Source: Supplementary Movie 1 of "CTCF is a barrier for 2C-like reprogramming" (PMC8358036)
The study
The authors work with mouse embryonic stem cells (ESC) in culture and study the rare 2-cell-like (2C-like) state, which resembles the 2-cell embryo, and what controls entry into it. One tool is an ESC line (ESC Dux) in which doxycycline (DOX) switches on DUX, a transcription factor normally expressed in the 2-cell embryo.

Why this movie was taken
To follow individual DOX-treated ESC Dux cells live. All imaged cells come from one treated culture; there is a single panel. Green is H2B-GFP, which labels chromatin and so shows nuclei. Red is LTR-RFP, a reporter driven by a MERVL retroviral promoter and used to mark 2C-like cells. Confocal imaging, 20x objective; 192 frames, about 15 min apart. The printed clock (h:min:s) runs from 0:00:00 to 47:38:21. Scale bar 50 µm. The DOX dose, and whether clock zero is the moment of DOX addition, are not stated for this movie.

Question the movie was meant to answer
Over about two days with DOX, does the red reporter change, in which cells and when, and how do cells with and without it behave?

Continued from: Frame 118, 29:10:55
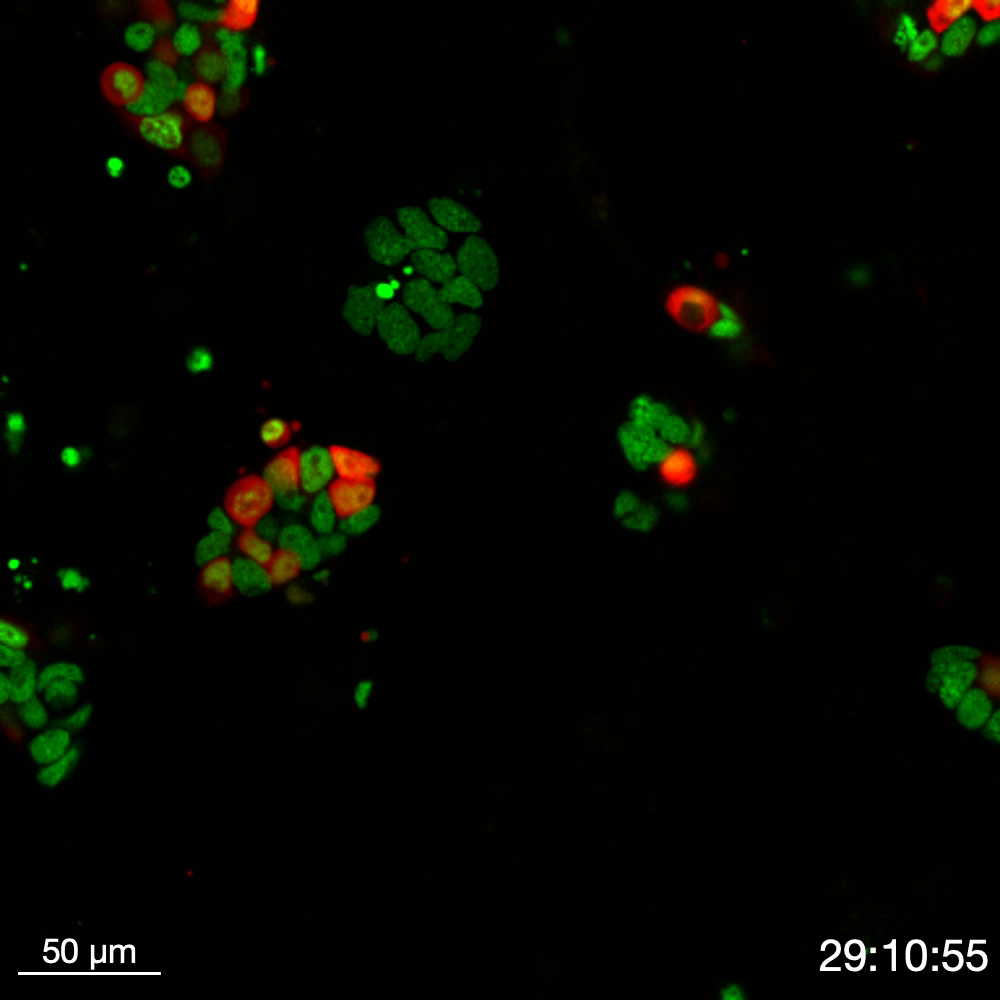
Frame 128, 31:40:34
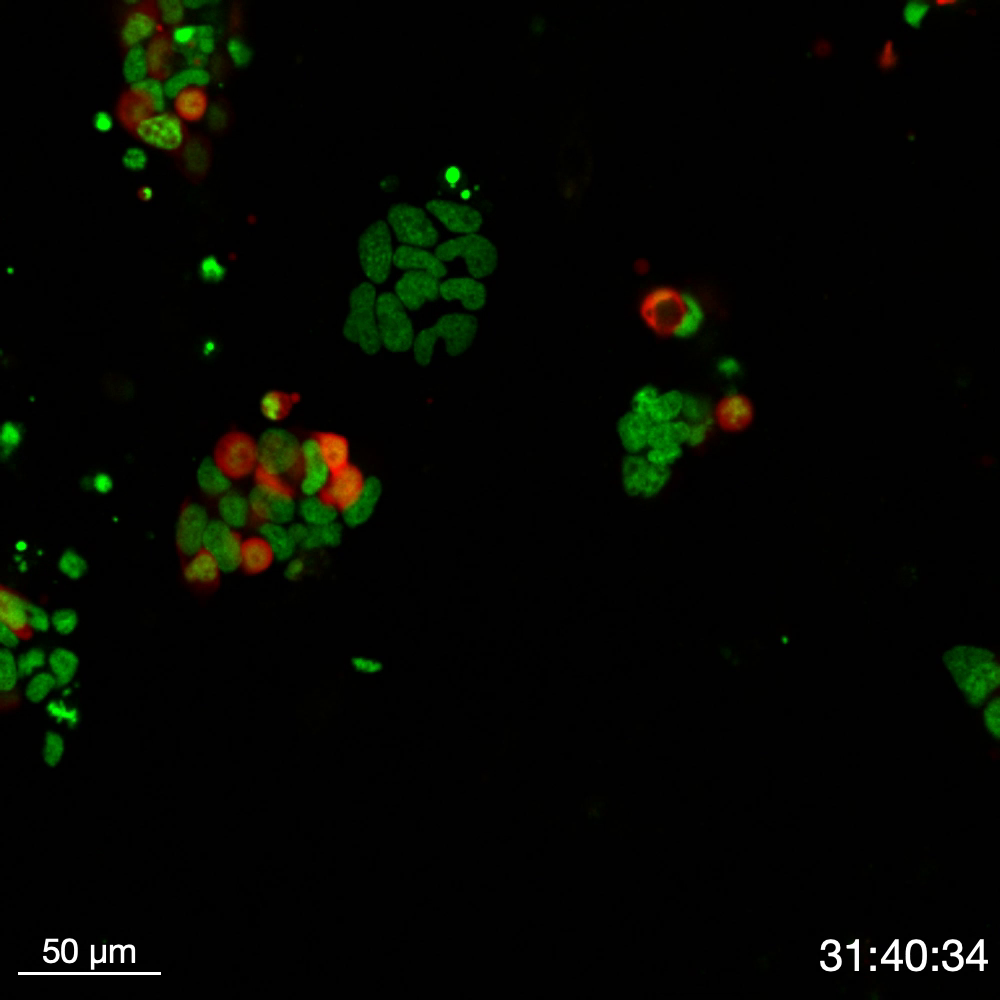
The MERVL-negative population enters another burst of division while dead cells are cleared. In the colony below and left of the central island, reporter-negative cells condense chromosomes at 30:26; small round nuclei follow by 31:41, when another cell shows ragged mitotic chromatin. An LTR-RFP-positive cell brightens beside them.

The negative island expels its apoptotic fragments between 29:41 and 29:56. They then sit outside while about ten nuclei, some now kidney-shaped, pack together, probably because live neighbours squeezed the corpse out and closed the gap.

Above the central island, the dying positive cell's chromatin settles into a crescent while RFP persists, supporting apoptosis with an intact membrane. Within the island, one positive cell is squeezed into a sliver and a lower one rounds up and brightens.

The arm's tip cell shrinks and dims by 30:26. A nucleated RFP-positive sphere then appears nearby, perhaps another cell entering focus, so the tip cell's fate stays open. The lower arm's separated nuclei regroup. The lone chromatin bar stays condensed.

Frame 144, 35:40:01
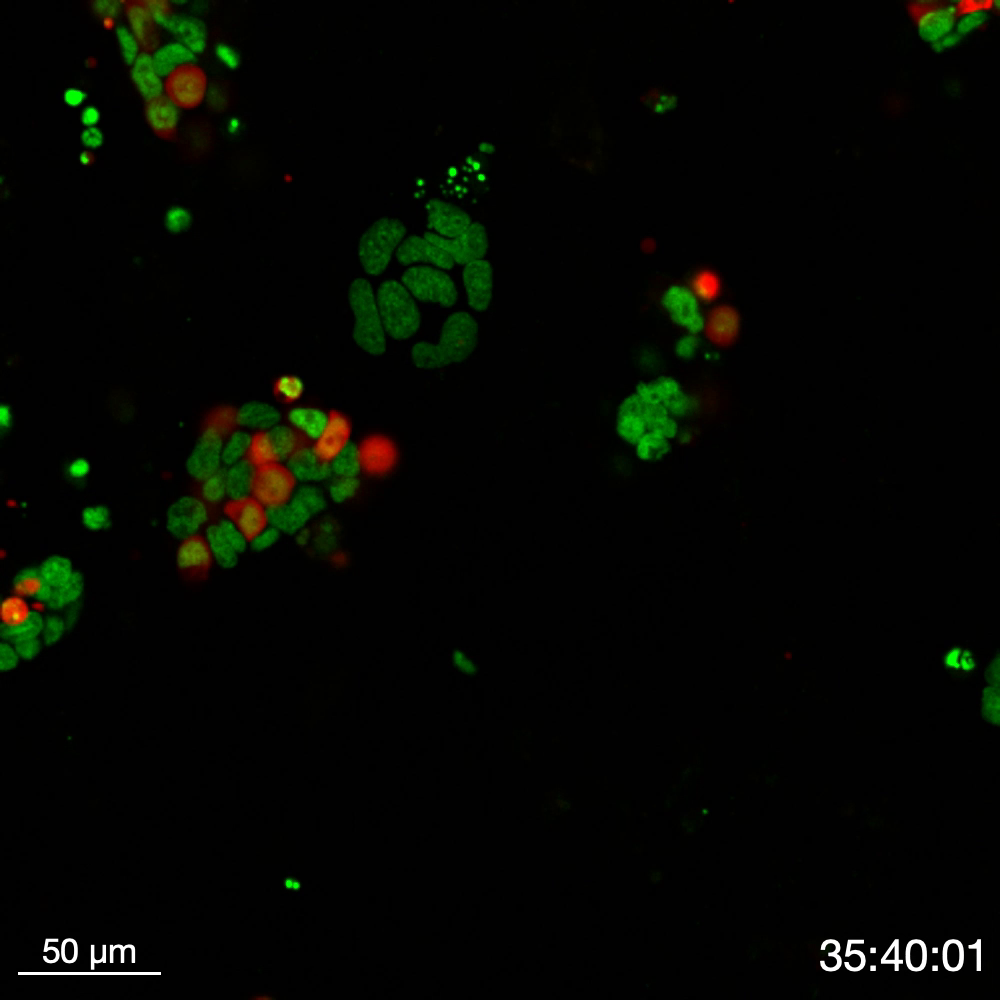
Reporter-negative cells drive a mitotic burst in the central island. Two nuclei condense by 32:55, another shows prophase-like threads at 33:40, and several ragged chromatin masses appear at 34:25-34:55; by 35:40 interphase nuclei replace them. The brightest LTR-RFP-positive cells there show no mitotic chromatin, consistent with slowed cycling, though few are followed.

MERVL-active cells instead round up or die. Below this island, a positive cell becomes small RFP bodies, one with compact chromatin, by 34:25. In the colony to the left, another rounds into RFP-bright balls with compact chromatin by 35:40. The pyknotic cell above the central island keeps RFP for four more hours, so late apoptosis can retain cytoplasm for long. The sphere beside the island probably entered focus. In the upper arm group, the ring-like positive cell is replaced by a smaller dense sphere after 34:55, through shrinkage or exchange.

The colony to the left and the lower arm compact, probably as contacts tighten. The negative island stays undivided and negative, as expected when its cells are only about 11-17 h past their last divisions and earlier cycles there took 16-22 h. The lone chromatin bar drifts and dims while still condensed, further favouring a dead remnant.

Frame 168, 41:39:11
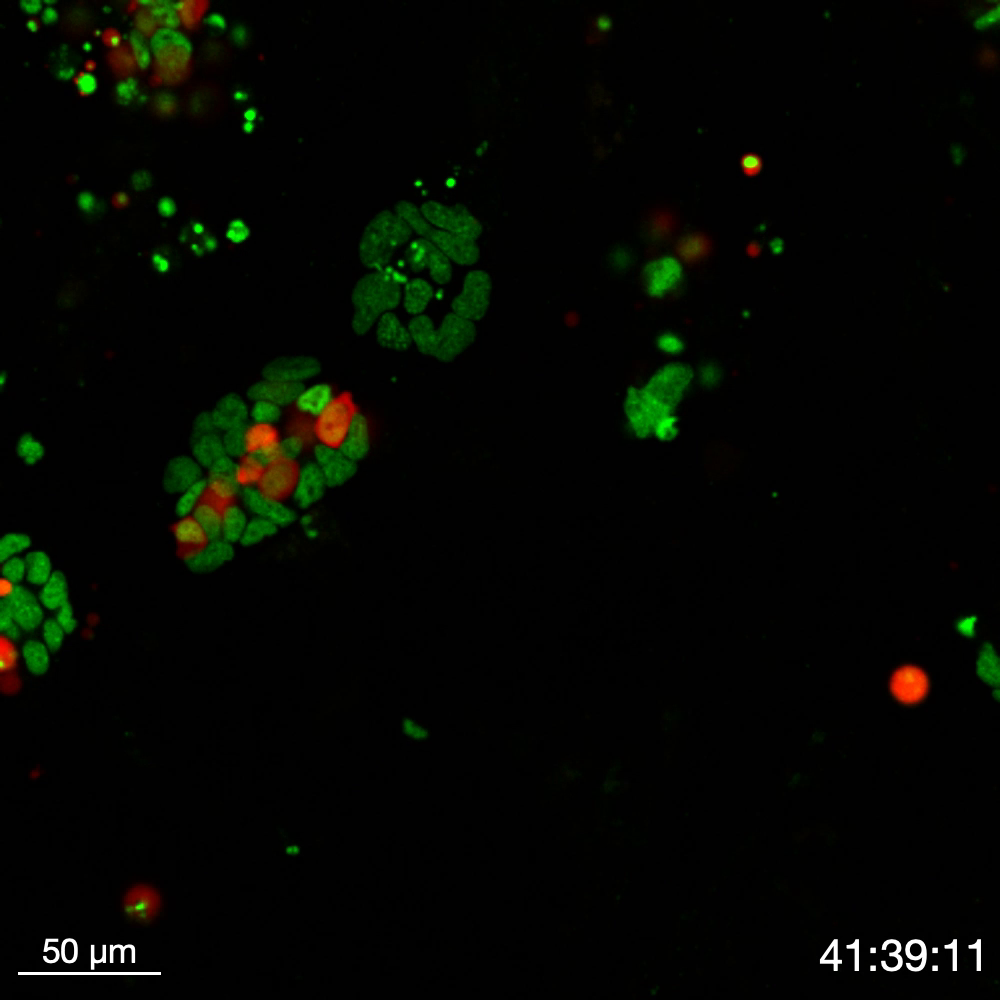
Division continues among reporter-negative cells, but death is spreading. In the negative island, chromatin fragments lie among intact nuclei by 37:40, probably from another apoptosis, although older debris could have drifted over it. A neighbour's chromatin turns granular and forms a metaphase plate at 39:39; it is gone by 40:39, and smaller nuclei, probably including daughters, follow. This cell probably descends from the division at 18:42, so its cycle lasted about 21 h, and it is the only clear mitosis here since about 25 h. LTR-RFP stays absent there.

The pyknotic MERVL-active cell detaches from the central island and keeps RFP until 38:40, but only clumped chromatin remains by 39:39: late membrane rupture about ten hours after pyknosis. RFP-positive bodies with condensed chromatin also appear beside the arm, whose positive cells dwindle, and dead chromatin accumulates around the upper-left island.

MERVL activity is not immediately lethal, however: several bright nucleated cells persist in the central island, while its negative neighbours tighten around them. The colony to the left instead spreads into separate nuclei, reversing its earlier compaction.

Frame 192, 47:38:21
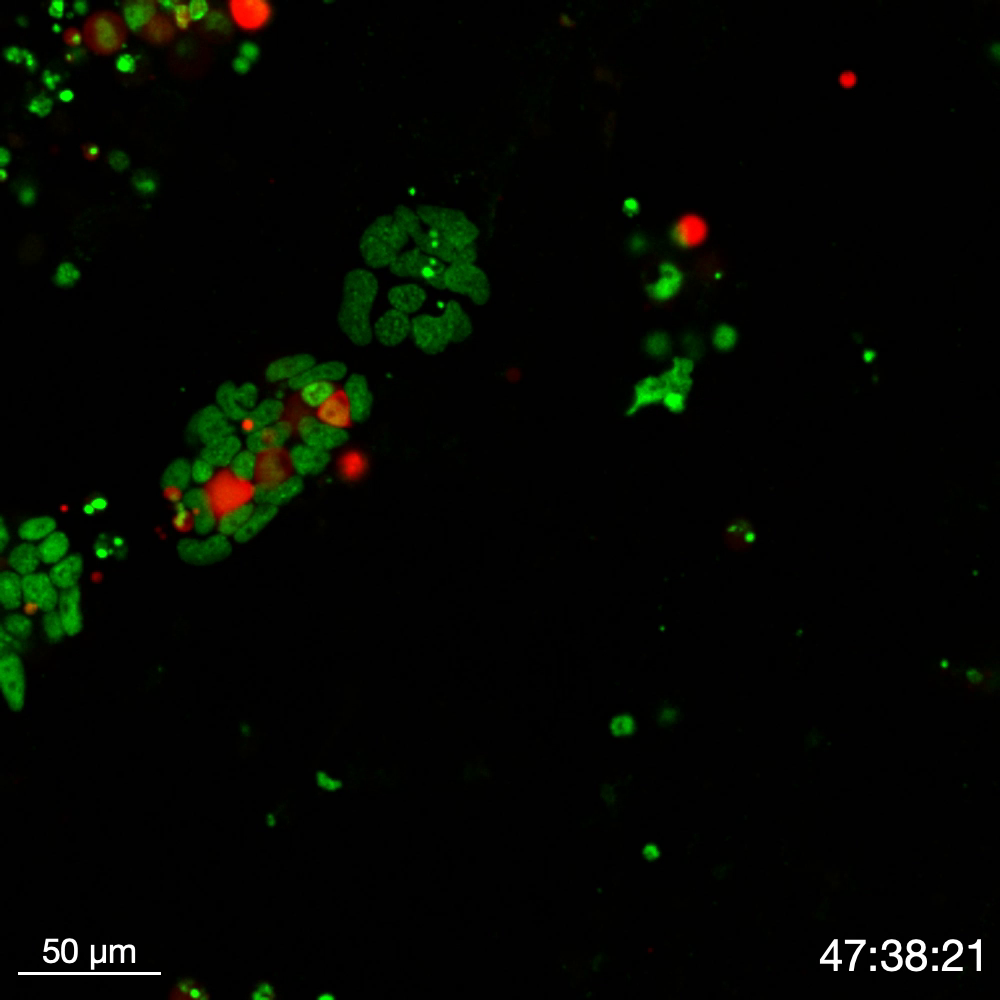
By the end of the movie, DUX-driven MERVL activity persists in only a minority of cells, and apoptosis keeps reducing that minority. At the central island's lower tip, an LTR-RFP-positive cell keeps an intact nucleus at 42:39, has broken its chromatin by 43:39, and leaves RFP-bearing fragments at the edge. Two rounded positive cells in the interior dwindle to small bodies, probably also dying. Yet the positive cell near the upper rim stays nucleated throughout, so the outcome varies. The lower cell's sudden brightening in the last hour is probably rounding or focus.

The RFP-bright floating sphere at the far right reveals clumped chromatin as it drifts away, consistent with apoptosis. Arm nuclei become small and jagged, and a reporter-negative nucleus in the central island turns compact and lobed after 46:09, dying or in failed mitosis, so reporter-negative cells deteriorate too.

The negative island stays LTR-RFP-negative, but holds only about 10-12 nuclei, as at 27 h. Cells born in the burst at 23-25 h are now 23-25 h old, past the 16-22 h their predecessors took, yet show no new round. Cycling has therefore probably slowed or stopped, with death offsetting the one later division; out-of-plane growth could hide some cells.

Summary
ESC normally keep MERVL silent. DUX opens its LTRs, LTR-RFP reports the response, and H2B-GFP shows whether each nucleus is intact, mitotic or fragmented. At 0 h no cell is reporter-positive. The first positive cells appear at about 4:30-6 h, and by 8-18 h more have switched on, one by one within mixed colonies, as expected if DUX dose or chromatin readiness differs between cells. RFP-bright cells cover their largest area at about 22 h and roughly a third of that at the end.

Reporter-negative neighbours keep dividing, with mitoses from the first hours to about 40 h. Positive cells can migrate, stretch between groups and enter mitosis, but from about 16-20 h they increasingly round up, shrink or break into RFP-bearing bodies with condensed chromatin, as in apoptosis. Negative cells also die, the first clear cases coming by about 9-12 h. By 47:38 a few bright nucleated cells remain in the central island among many negative ones, amid debris; the large colony has left the field, so its fate is unknown.

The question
The movie answers this partly. Onset is clear: LTR-RFP is absent at 0:00:00, scattered at 12:43:12, strongest at about 21:42:00 and receding by 31:40:34. Measured over nuclei in the field, the positive share goes from none to about 7% at 12:43, 26% at 22 h and 10% at the end. It arises in individual cells of most colonies, while one island never responds. Negative cells divide repeatedly; a few positive cells condense chromatin, one probably divides slowly, and many apparently die.

The comparison is limited. Few cells were followed, many drift or change focus, and negative cells die too. A companion movie of wild-type ESC shows cells already LTR-RFP-positive at its start that break up or disappear while negative colonies expand, so loss of positive cells is not peculiar to DOX. This movie cannot establish that MERVL activation, rather than DUX, DOX or imaging stress, causes death; in other ESC, forced Dux but not forced MERVL expression raised apoptosis, partly through Noxa (PMC12716392).

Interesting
1. The always-negative island has large, dim nuclei and grows from four to only about 10-12. Five cells there took about 16-22 h between divisions, several cells died, including probably both sisters of one division, and only one mitosis was clear after 25 h. It may be a clone that silenced the DUX transgene, or differentiated cells refractory to DUX. The lack of response is clear; the cause is a guess. Staining for DUX and OCT4 after imaging would separate these.

2. Mitosis can be slow here. In the central island a positive cell kept a plate from about 14:00 to 15:43 and then probably divided, a weakly positive one kept ring-like chromatin for about three hours and left a single nucleus, and a reporter-negative one held a plate for over two hours with the same result. Delay is therefore not restricted to visible MERVL activity and may reflect DUX, DNA damage or imaging stress. My confidence is low, with few cells in one plane. Z-stacks with a FUCCI reporter, phospho-H3 and γH2AX, with and without DOX, could test this.

3. A pyknotic positive cell kept RFP for about ten hours before losing it, whereas another lost it within 15 min after about three hours. Membrane rupture may come late and variably, so RFP-based counts could include dead cells. I am moderately sure; focal drift could contribute. Annexin V and a membrane-impermeant DNA dye during imaging would test it.

